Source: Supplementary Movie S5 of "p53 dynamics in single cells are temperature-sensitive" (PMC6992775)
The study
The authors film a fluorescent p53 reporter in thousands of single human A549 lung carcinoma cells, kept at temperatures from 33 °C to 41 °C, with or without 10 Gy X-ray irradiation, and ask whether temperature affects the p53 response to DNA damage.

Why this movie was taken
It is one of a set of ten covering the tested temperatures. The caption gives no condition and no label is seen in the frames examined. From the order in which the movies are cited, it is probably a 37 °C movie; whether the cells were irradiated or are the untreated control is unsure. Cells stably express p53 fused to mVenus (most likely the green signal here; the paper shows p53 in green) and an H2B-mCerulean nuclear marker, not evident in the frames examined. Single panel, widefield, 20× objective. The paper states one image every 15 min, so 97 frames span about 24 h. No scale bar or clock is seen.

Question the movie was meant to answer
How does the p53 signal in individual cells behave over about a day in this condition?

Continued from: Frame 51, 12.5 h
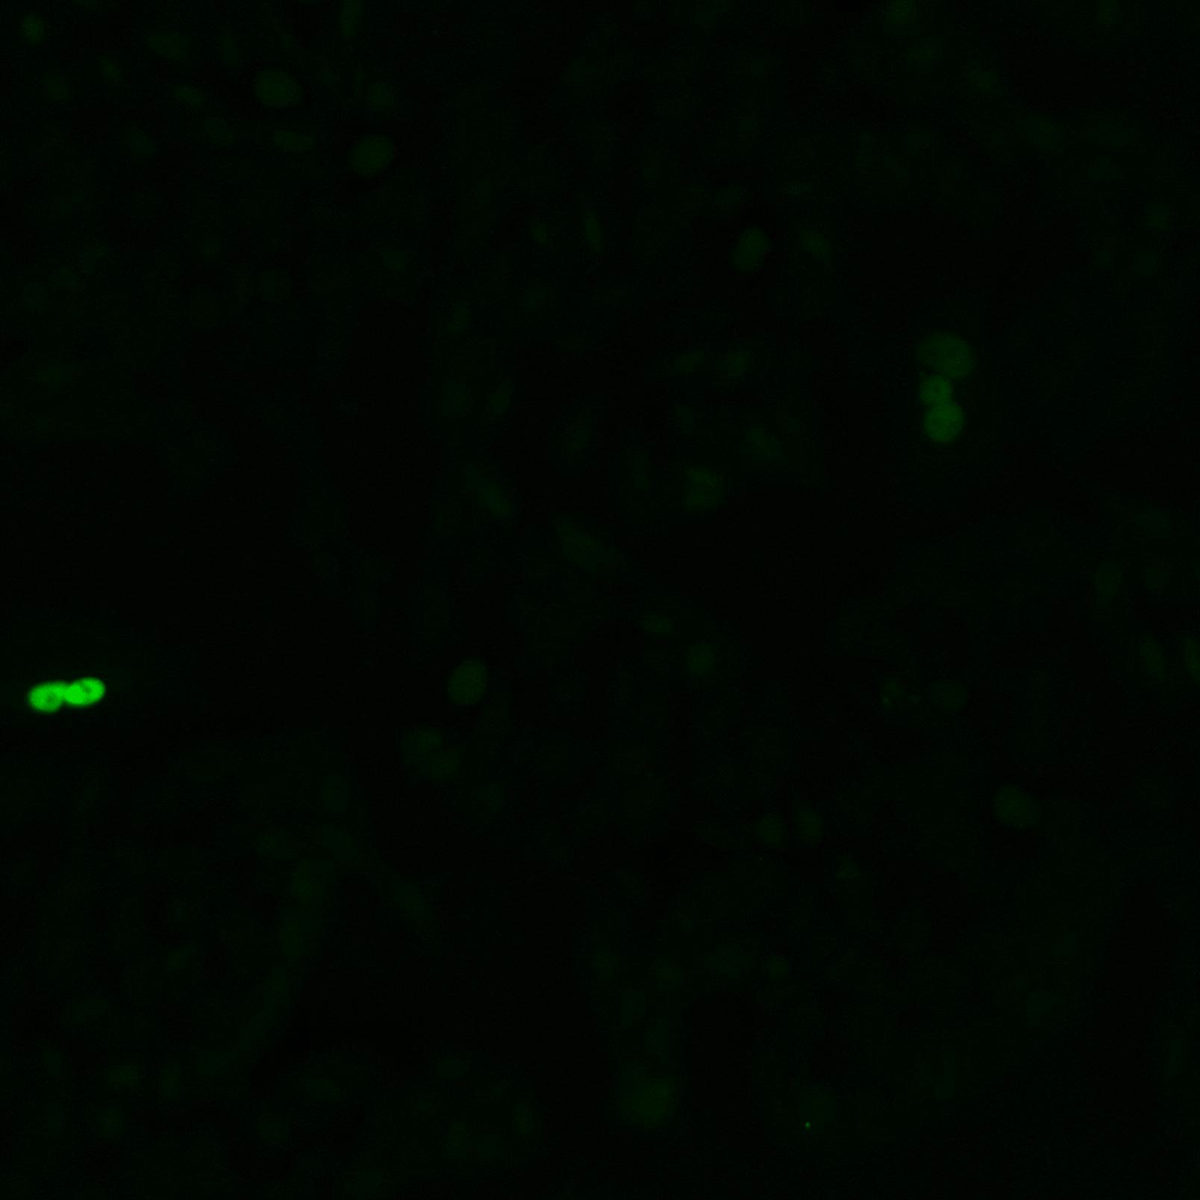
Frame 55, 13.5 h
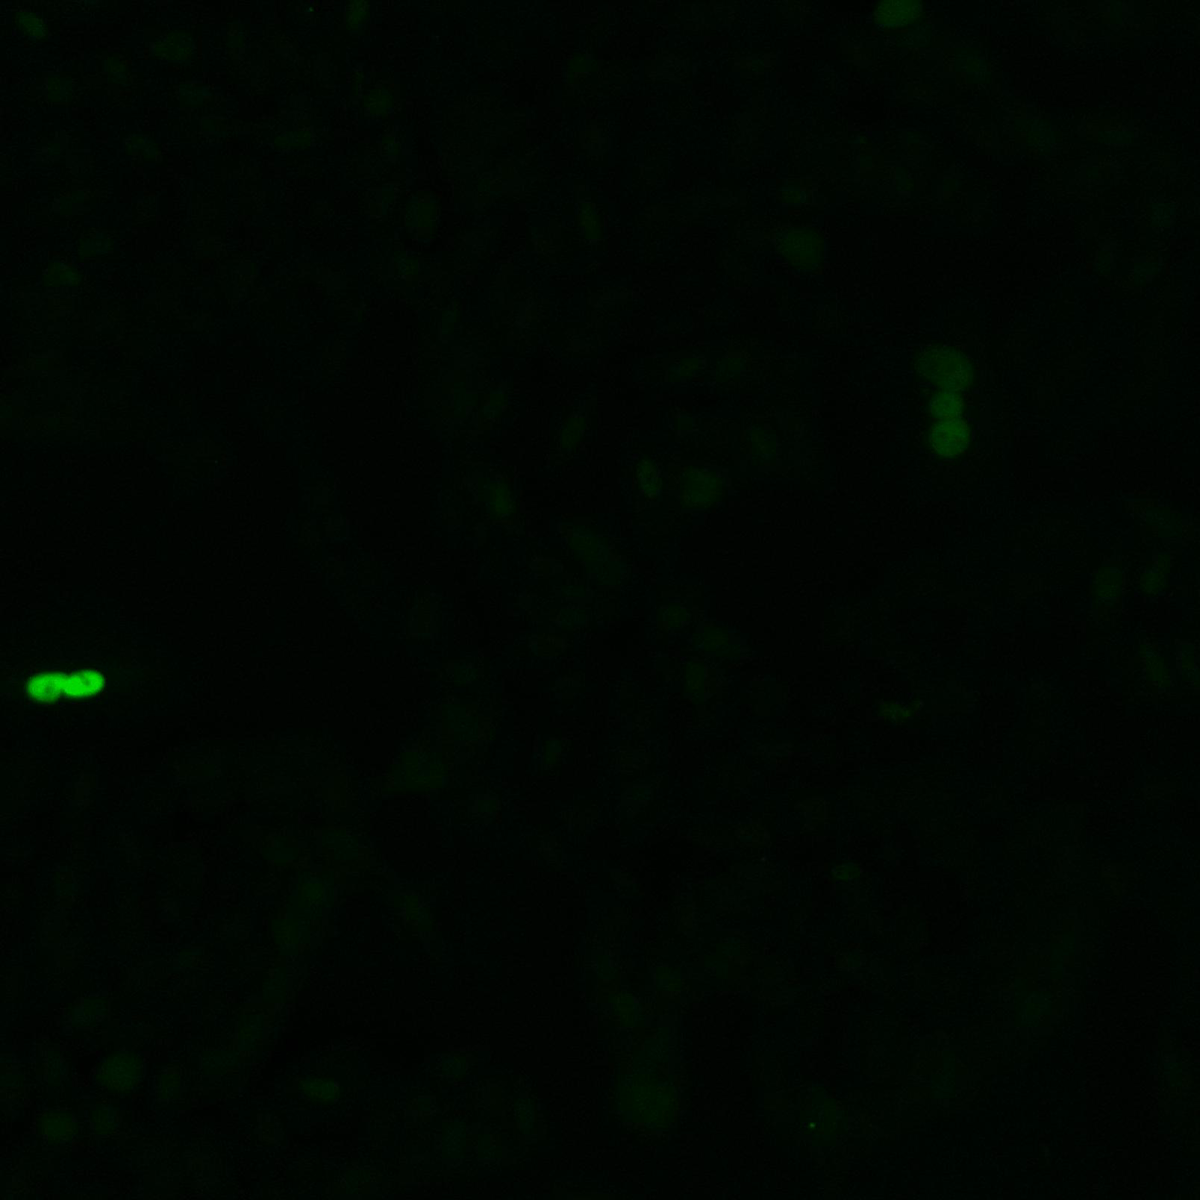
Cells go on completing mitosis without mobilising p53. Both rounded upper-left cells form paired daughters by 12.8 h, as does the disc left of centre, whose daughters are barely visible by 13.0 h as they flatten and reporter presumably returns to small nuclei. A central cell rounds by 12.8 h, stays round at 13.0 h and splits by 13.2 h, so its round phase lasts roughly the half hour seen in earlier divisions. New discs at lower left and upper centre at 13.5 h suggest that mitotic entry continues, still favouring an untreated culture.

The bright pair holds p53 steady. This plateau has now lasted about 6 h, a full pulse period in other studies, making a slow ordinary pulse less likely than sustained stabilisation or high reporter expression. Its nuclei stay joined and keep their probable nucleoli, with no mitotic rounding.

The multinucleate cell brightens a further 15% or so to a fourth peak near 13.5 h, the large nucleus rising with the smaller two. Repeated rises every 4 h or so fit p53 feedback being triggered again and again, perhaps by damage that persists in this cell.

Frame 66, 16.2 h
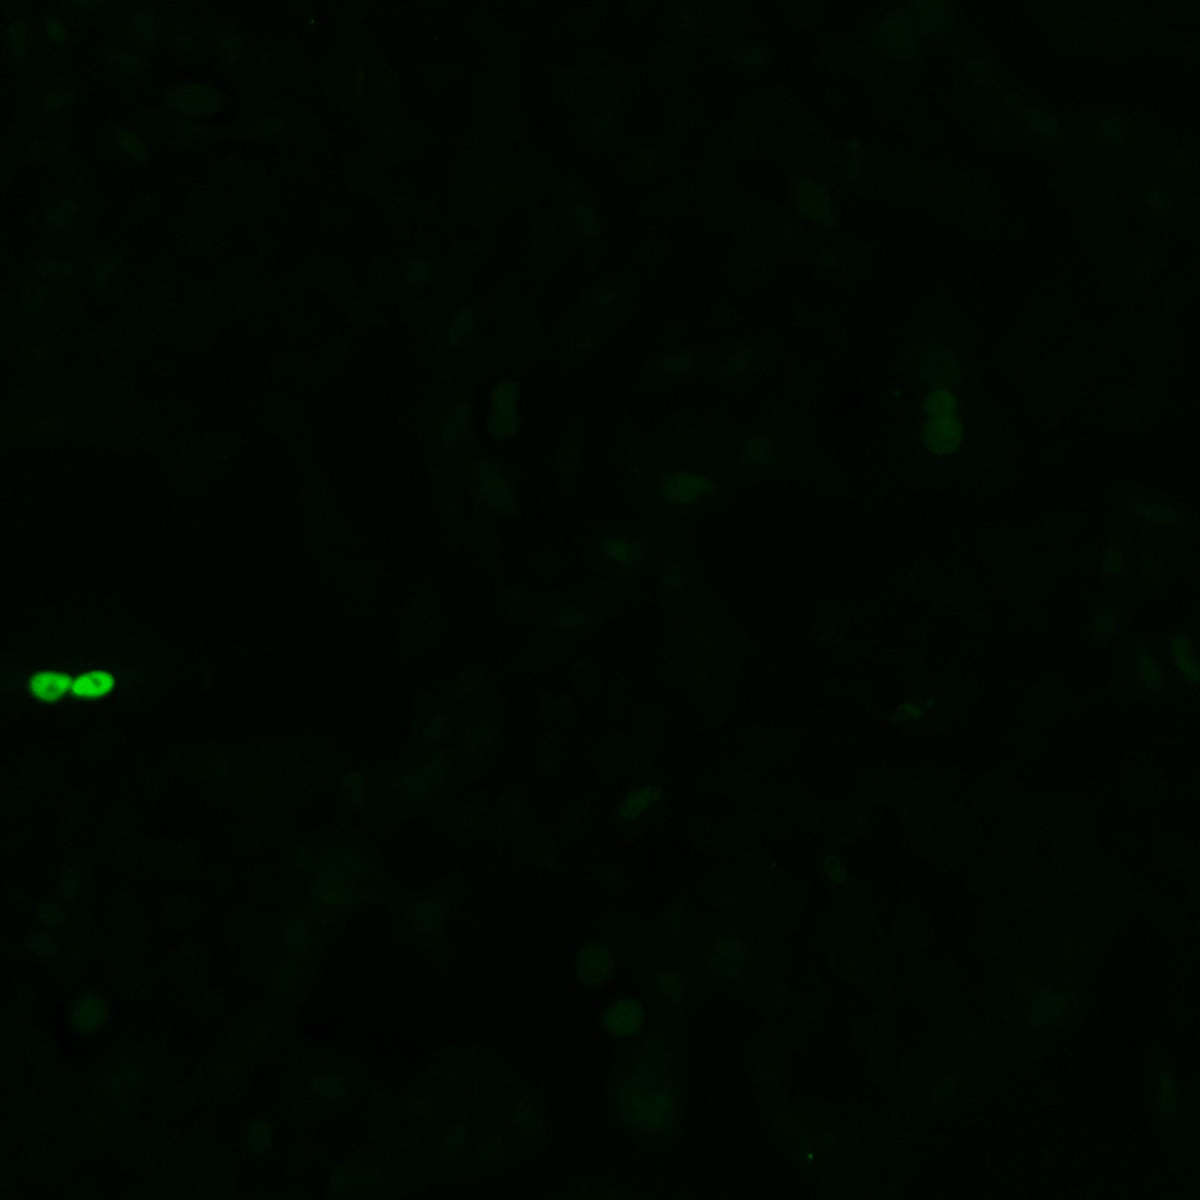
The bright pair still holds p53 far above the rest of the culture, and its left nucleus stays about 15% dimmer than its partner. The nuclei remain overlapped until about 15.2 h, then draw apart to a narrow contact by 16.2 h. Loss of overlap explains the dimmer junction, but the left nucleus is also fainter across its body. It may be flatter or hold less p53. Two nuclei sharing one cytoplasm would be expected to import similar amounts, so a lasting difference would favour two cells, though this one is too small to decide. Both keep their probable nucleoli.

The rest of the culture stays low in p53 and keeps entering mitosis. A central disc at 15.2 h probably forms the two small bodies seen at 15.8 h, and new discs stand at lower left and lower centre by 16.2 h.

The multinucleate cell ends its fourth pulse: all three nuclei fade together, losing more than half their total signal by 16.0 h, the largest becoming nearly invisible. The smaller two stay sharp-edged and the pair stays level, so a general loss of focus is unlikely; p53 clearance fits better.

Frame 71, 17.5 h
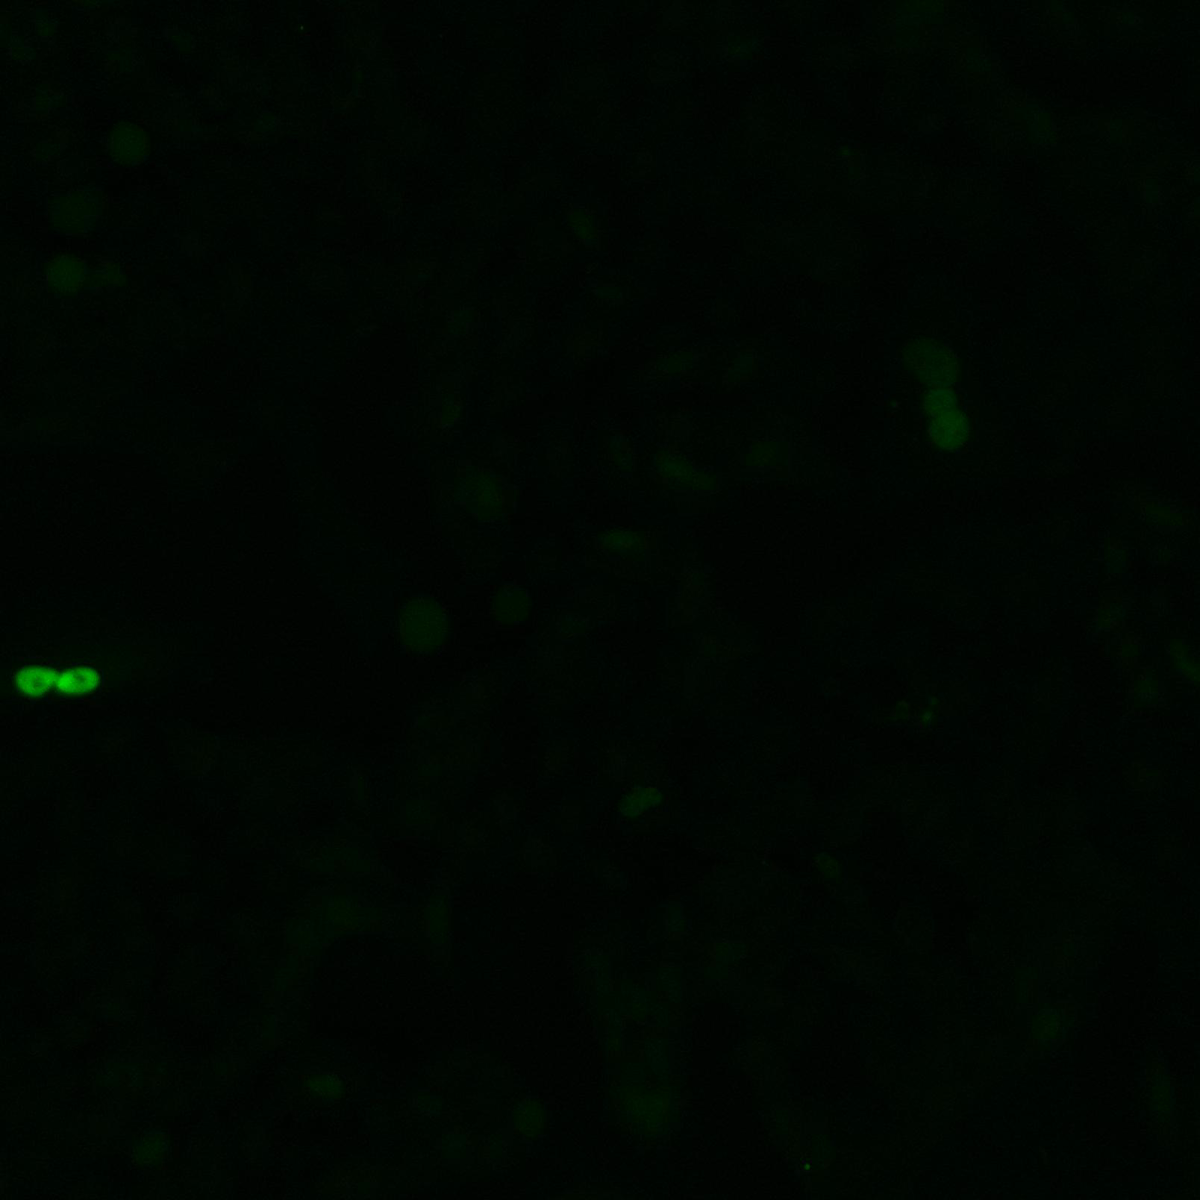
The bright pair loses reporter signal for the first time, about a fifth of its total, most clearly in its right nucleus, so the two nuclei now look nearly equal. Degradation has probably begun to outpace p53 synthesis, ending a plateau of some 8 h. The multinucleate cell brightens over the same interval, so bleaching or a field-wide focus change is an unlikely cause, though local defocus remains possible. Convergence fits nuclei sharing one cytoplasm, though sisters remain possible. The nuclei stay in contact, keep their probable nucleoli and do not round up.

The multinucleate cell starts a fifth rise: its nuclei regain more than half as much signal again, and the largest is plainly visible by 17.0–17.5 h. Recovery on this scale shows that the earlier fading was reversible, as in a pulse, rather than death.

Elsewhere, p53 stays low and cells keep dividing: the lower-left disc splits by 16.5 h, and a cell at the right edge is round at 17.0 h and paired by 17.2 h. Fresh discs at upper left and left of centre suggest more mitotic entry, still favouring an untreated culture.

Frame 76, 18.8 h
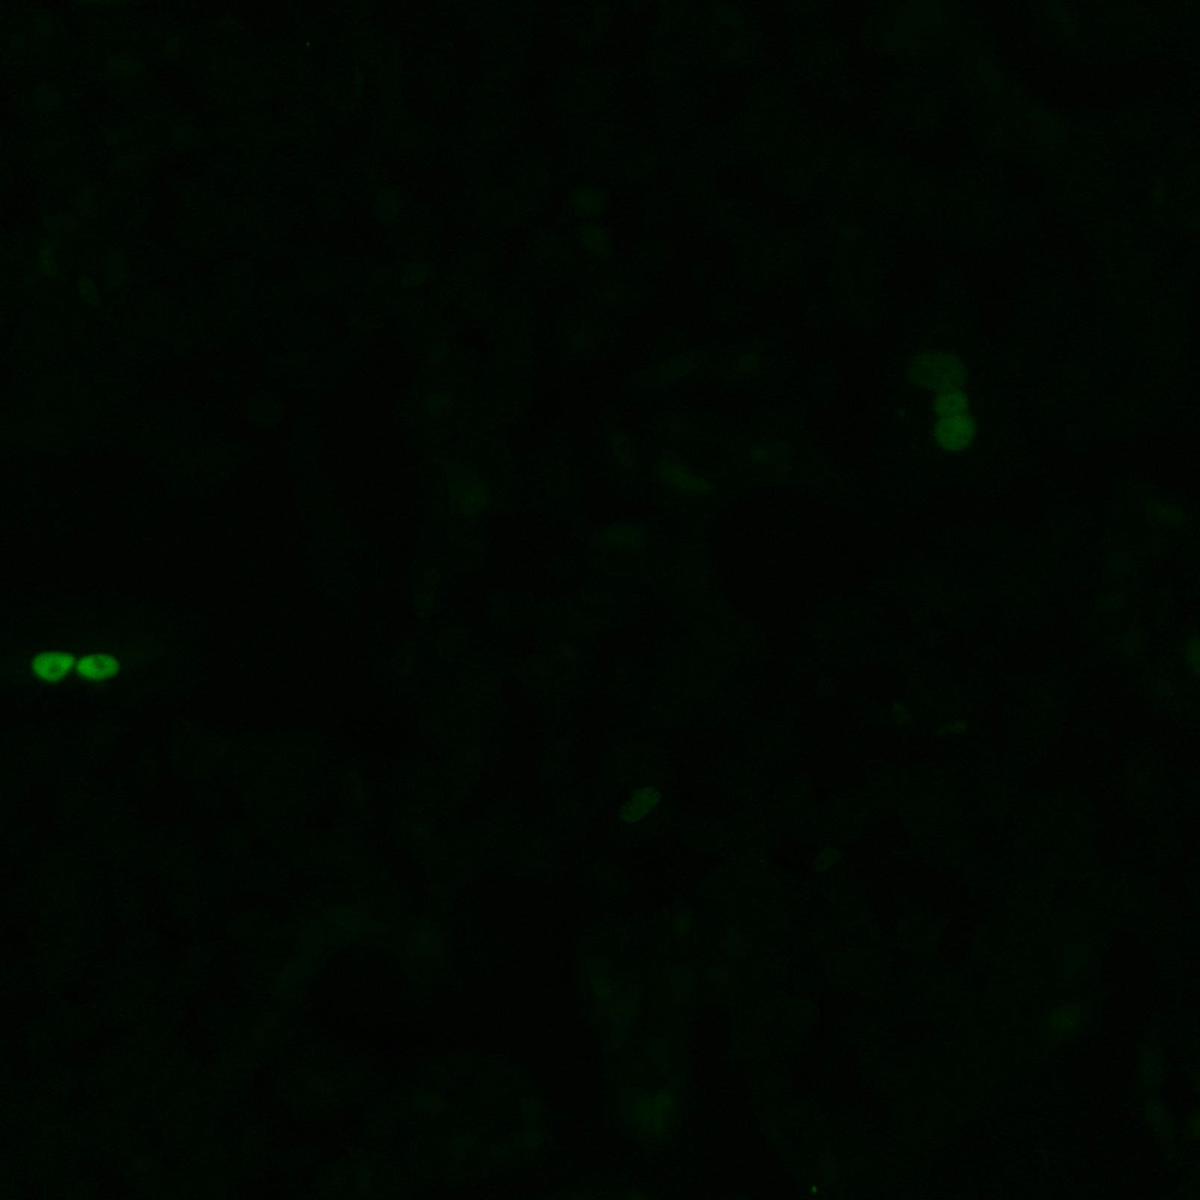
The bright pair loses p53 steadily, about 30% in 1.2 h, as degradation outpaces synthesis. Both nuclei dim and end nearly equal while keeping almost the same size and shape, so spreading cannot explain the fall. The multinucleate cell brightens to a fifth peak near 18.8 h over the same period, which makes a general focus change or bleaching unlikely. At this rate half the signal would go in a little over 2 h, whereas MDM2 can clear p53 within tens of minutes in other studies, so synthesis has probably not shut off. The nuclei part by a narrow gap and lose the brighter overlap, yet fade together, as expected for a shared cytoplasm; sisters remain possible.

One mitosis goes wrong. An unusually large rounded cell left of centre splits at 18.0 h into three bodies instead of two, and by 18.8 h four small, unequal nuclei lie there. This looks like a tripolar division, probably organised by extra centrosomes, and would share out chromosomes unevenly.

Elsewhere p53 stays low through ordinary mitosis. Two upper-left cells divide by 17.8 h, another by 18.2 h, and an upper-centre cell by 18.5 h; their daughters soon fade.

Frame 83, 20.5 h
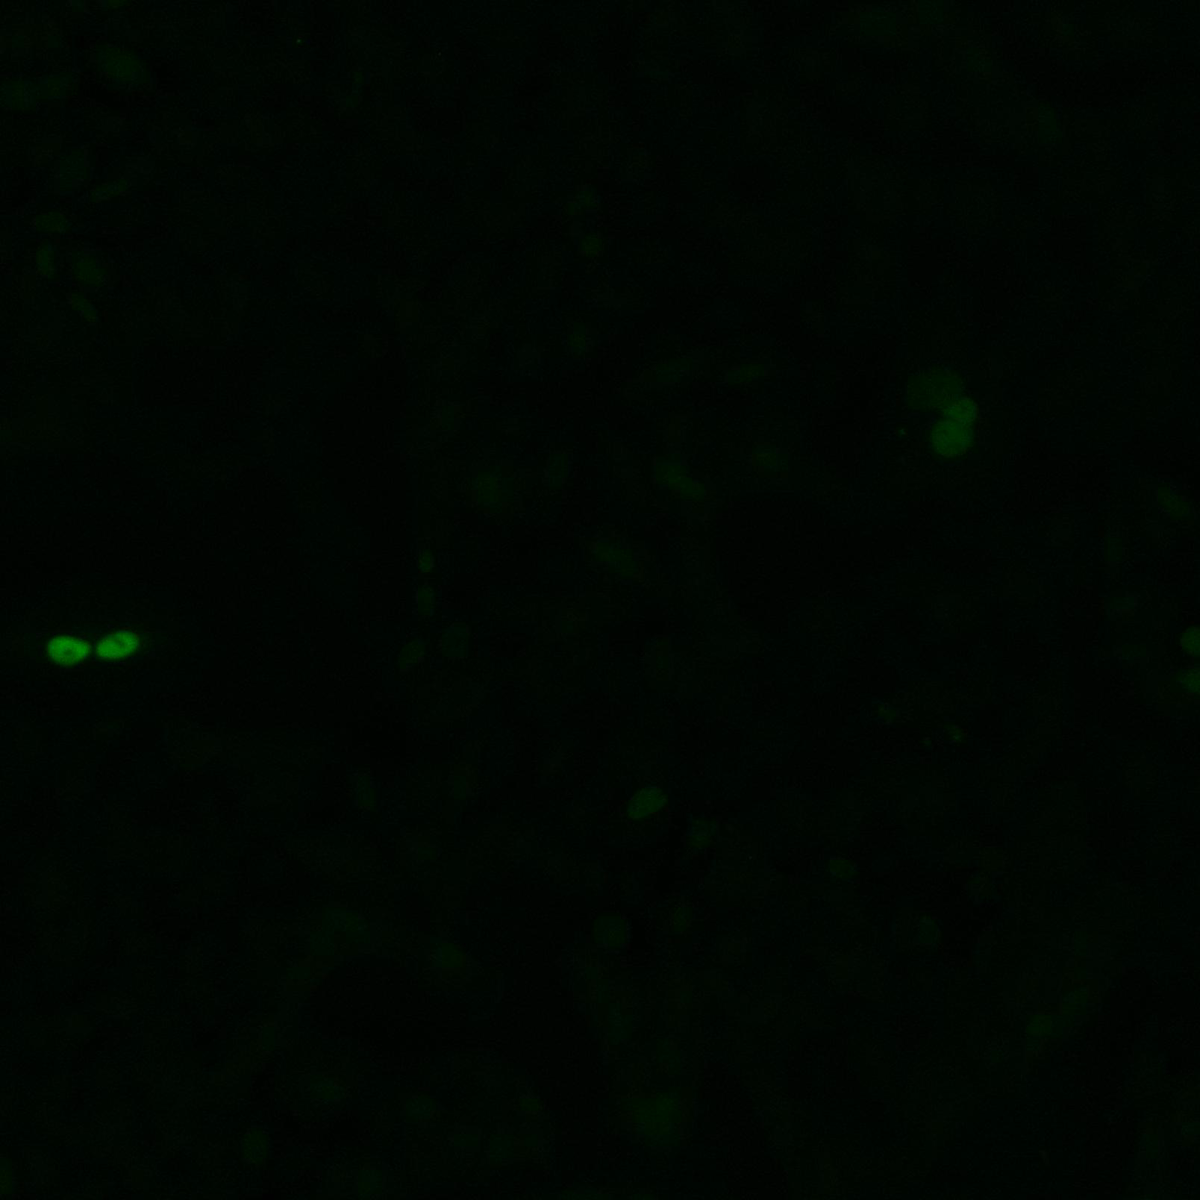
The bright pair's p53 loss nearly stops: its total falls by less than a tenth, mostly before 19.2 h, so synthesis and degradation are probably close to balance again at about half the plateau level. Both nuclei stay compact and similar in brightness, with their probable nucleoli still visible, and remain far above ordinary cells.

Its nuclei move apart until a clear gap lies between them, and the right one tilts. They still travel together inside one faint cytoplasm, so one binucleate cell remains likelier, though two attached sisters are possible.

The multinucleate cell comes down from its fifth peak, its nuclei dimming by about a fifth. The four small nuclei left by the tripolar division stand out more brightly by 20.2 h; p53 may be rising after the faulty division, but compaction or a better focus would look the same.

The rest of the culture goes on dividing with low p53. A lower-right cell rounds by 19.2 h and splits by about 19.5 h, an upper-left disc divides by 20.2 h, and a right-edge cell forms two bodies by 20.5 h. None shows a p53 surge, still favouring an untreated culture.

